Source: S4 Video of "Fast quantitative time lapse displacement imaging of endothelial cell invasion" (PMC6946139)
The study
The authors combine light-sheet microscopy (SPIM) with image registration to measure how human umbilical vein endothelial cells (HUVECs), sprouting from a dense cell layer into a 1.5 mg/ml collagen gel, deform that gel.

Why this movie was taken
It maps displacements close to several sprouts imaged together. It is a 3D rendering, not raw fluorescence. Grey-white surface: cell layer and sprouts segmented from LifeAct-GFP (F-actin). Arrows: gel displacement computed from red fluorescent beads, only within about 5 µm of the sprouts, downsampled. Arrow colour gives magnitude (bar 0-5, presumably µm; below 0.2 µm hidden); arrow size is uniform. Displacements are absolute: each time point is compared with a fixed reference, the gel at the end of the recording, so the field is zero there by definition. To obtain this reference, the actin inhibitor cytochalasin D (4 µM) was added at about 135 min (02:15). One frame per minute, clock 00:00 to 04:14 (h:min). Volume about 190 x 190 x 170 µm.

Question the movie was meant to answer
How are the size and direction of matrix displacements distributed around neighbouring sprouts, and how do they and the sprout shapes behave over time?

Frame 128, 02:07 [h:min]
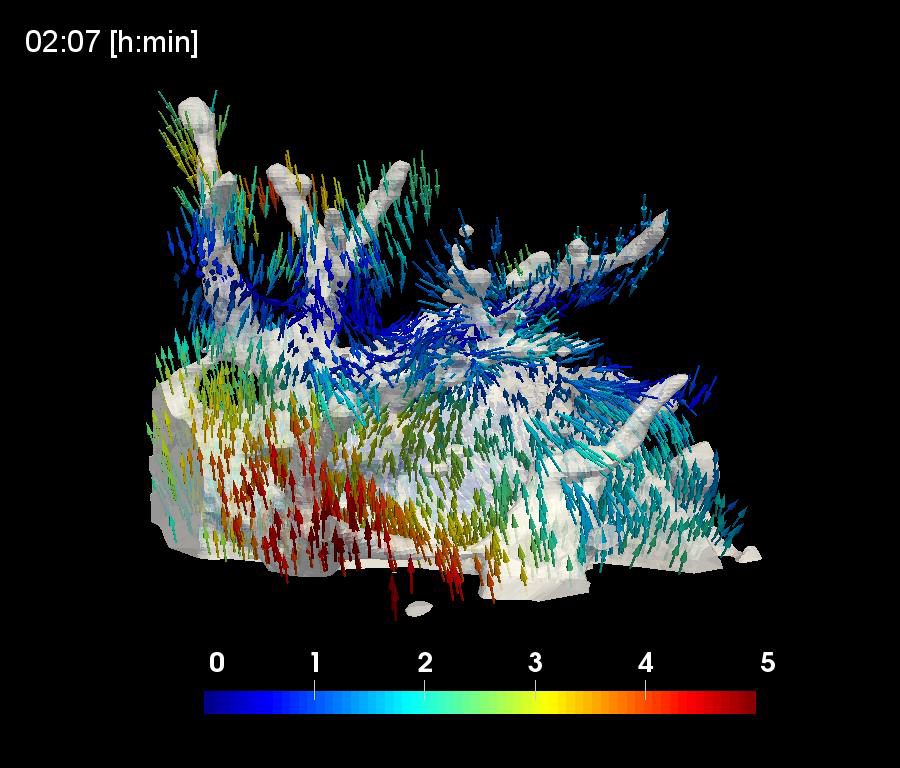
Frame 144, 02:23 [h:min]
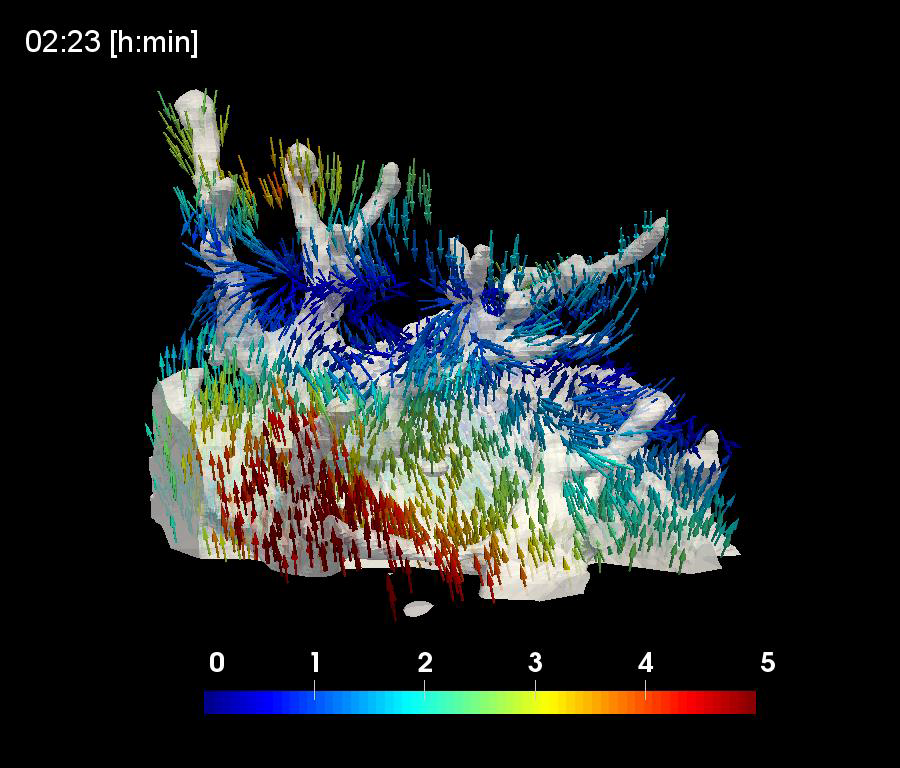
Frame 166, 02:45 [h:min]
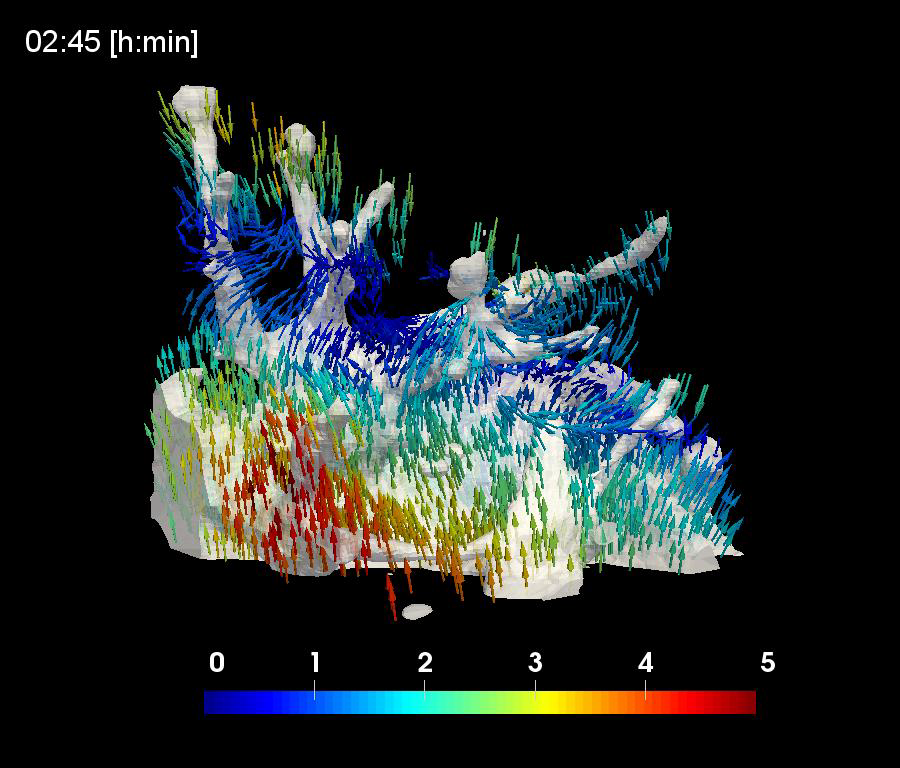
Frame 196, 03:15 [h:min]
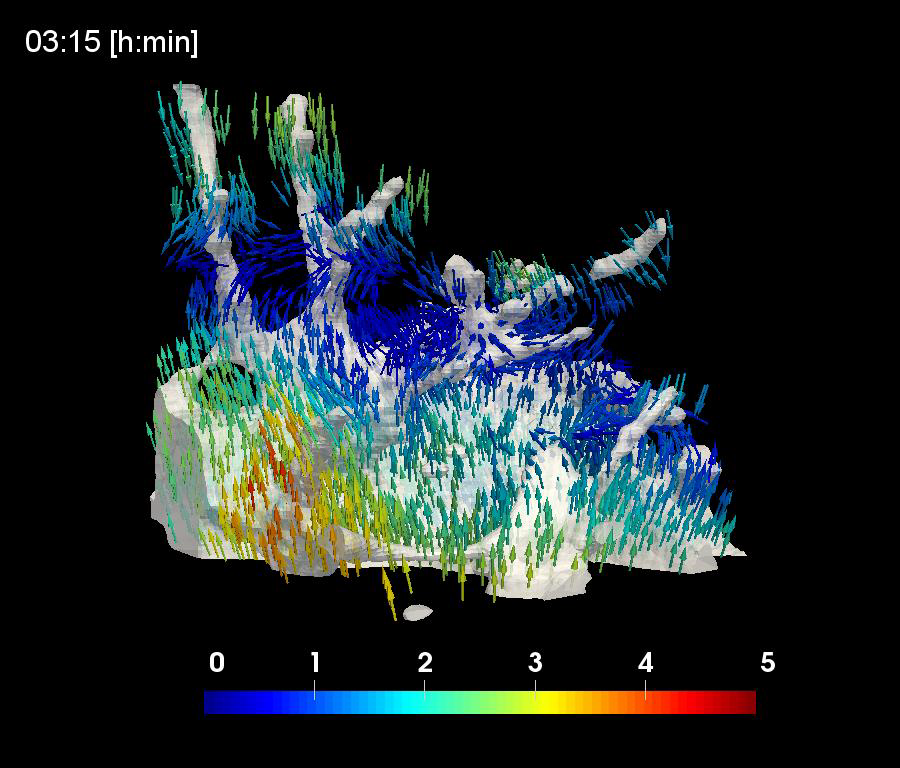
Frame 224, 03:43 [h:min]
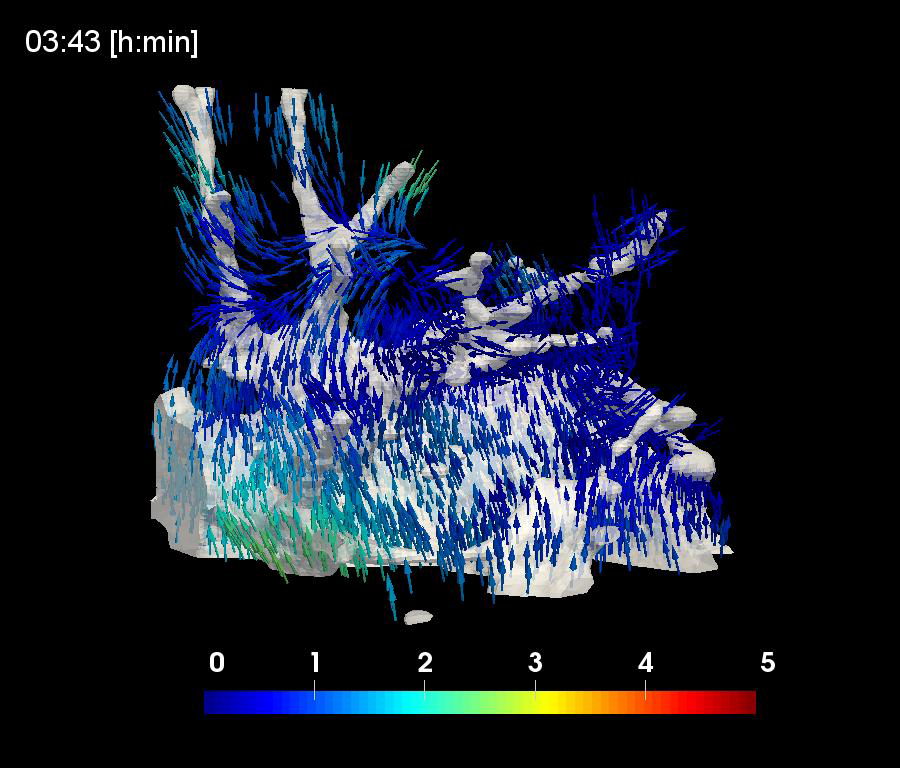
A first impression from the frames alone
Sprout lengthens faster after actin inhibition. Seen: the rounded knob present at 02:45 becomes a narrower, longer shaft that reaches the height of the tall sprout by about 03:23, after which both end flat. Growth exceeds the few micrometres of gel recoil. Established: cytochalasin D caps actin barbed ends, so continued actin-driven extension would not be expected. Inference: lowered contractility may release microtubule-driven extension, or F-actin redistribution may bring an existing process above threshold. The flat end suggests cropping, so full length is unknown.

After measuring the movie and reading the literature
Sprout growth began before drug took hold
One blood-vessel sprout did lengthen by about 18 micrometres after an actin-blocking drug was added, but it was already growing, an untreated neighbour grew as fast, and most of the growth came before the tissue visibly relaxed; without an untreated control a partial drug effect cannot be excluded.

Whether the drug affected growth cannot be tested here: there is no vehicle control, no membrane label and no drug measurement at the sprout. What can be tested is timing and size.

One branch of one sprout does lengthen. In the arrow-free rendering of the same data, the tip of the left branch of sprout (ii) rises 18.4 um in projection between frames 134 and 188, 8.1 um of it in frames 160-188. About 2 um is a change of leading lobe near addition. Gel recoil at the tip is under about 1 um. The flat end is cropping, reached after about frame 205.

It was already growing. The tip gained 9.0 um in frames 75-127, before addition, and the later rate of about 0.3 um/min is within the drug-free range: neighbour (i) reached 0.55. Roughly a doubling of rate does occur near addition. Its best date is frame 128, seven minutes early, but other fits give 114-130 and the bootstrap range is 117-137, so I do not claim it precedes addition.

Addition is not arrival. In S4 Fig a dye takes about an hour to penetrate and relaxation is expected only then, here near frame 195. Cell-layer displacement agrees: level to about frame 165, falling clearly later. About three quarters of the rise was complete by frame 177.

The one independent treated movie, S1, partly agrees and partly does not. Its sprout advances about 22 um from 15 to 73 min after addition, then stops for over two hours. This is raw LifeAct, which argues against a threshold illusion. But before the drug it was level or slightly retracting, over only 14 minutes, and actin texture was already changing while the tip advanced. So 2 of 2 measurable treated sprouts lengthened in the window of rising dose, and drug action may overlap growth.

The paper analyses this sprout in Fig 2d,g only from 200 min and only for a retracting side protrusion. Drug-free protrusions in Fig 3 extend in faster, short bursts. Persistence of protrusions under cytochalasin B is known in other cells.

Seen: extension, prior growth, lag, eventual arrest in S1. Untested: what drives the extension and the speed-up. I favour ordinary extension continuing through the drug lag (about 73%), with a low-dose drug effect at 15-18%. The claim covers these two sprouts only.

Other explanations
1) A low, rising drug dose favours extension, through reduced contractility or microtubules (about 18%). For: speed-up near addition in S4, 2 of 2 measurable treated sprouts lengthened by about 20 um in this window, actin texture changing while the S1 tip advances, precedents in other cells. Against: 9.0 um of prior growth, layer displacement level during most of it, untreated neighbour as fast; a side branch of the same sprout shortened at frames 125-165 (row 158 -> 184). Tests needed and not possible here: vehicle control, nocodazole, blebbistatin.
2) F-actin redistribution reveals a process already there (about 4%). For: the surface is an Otsu mask of LifeAct. Against: a rounded tip advances over about 60 min; raw LifeAct in S1 shows the tip travelling. A membrane label is needed to exclude it.
3) Recoil, drift or rendering as main cause (about 3%). Against: recoil under about 1 um; the side branch moves the other way. The lobe switch contributes about 2 um. In S1 a landmark moved about 5 um the opposite way.
4) Passive elongation on loss of opposing tension (about 2%). Against: timing as in 1.

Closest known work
Nearest: PMC6946139 (source, opened): same sprout and drug, reports the lag and later retraction, not this extension. PMC3534040 (passages opened): in EMT-induced carcinoma cells in collagen gel, cytochalasin B scarcely or only partly inhibits protrusions and colchicine blocks them; other cells, persistence rather than acceleration. PMC4847871 (passages opened): 72 h cytochalasin B gives chick fibroblasts protrusions over 200 um long; other cell, drug and time scale. PMC11109655 (passages opened): lower contractility restores multicellular HUVEC sprouting in stiff gels; no cytochalasin, days not minutes. PMC4763258: found, not opened. Left as new: only a minute-scale record of two HUVEC sprouts advancing about 20 um between cytochalasin D addition and arrest.

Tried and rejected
Recoil or drift as sole cause (rejected). Onset at 160-166 (rejected). A sharp break at frame 128 as proof of pre-drug speed-up (weakened: 114-137 depending on the fit). A clean S1 arrest as drug acts (weakened: texture changes gradually during growth). Sprout (i) after the drug (unusable: at the crop plane by about frame 145). S2 as independent control (rejected). First tracker clipped the top rows; redone. Colour decoding has 0.5 um bins, so only its time course is used.

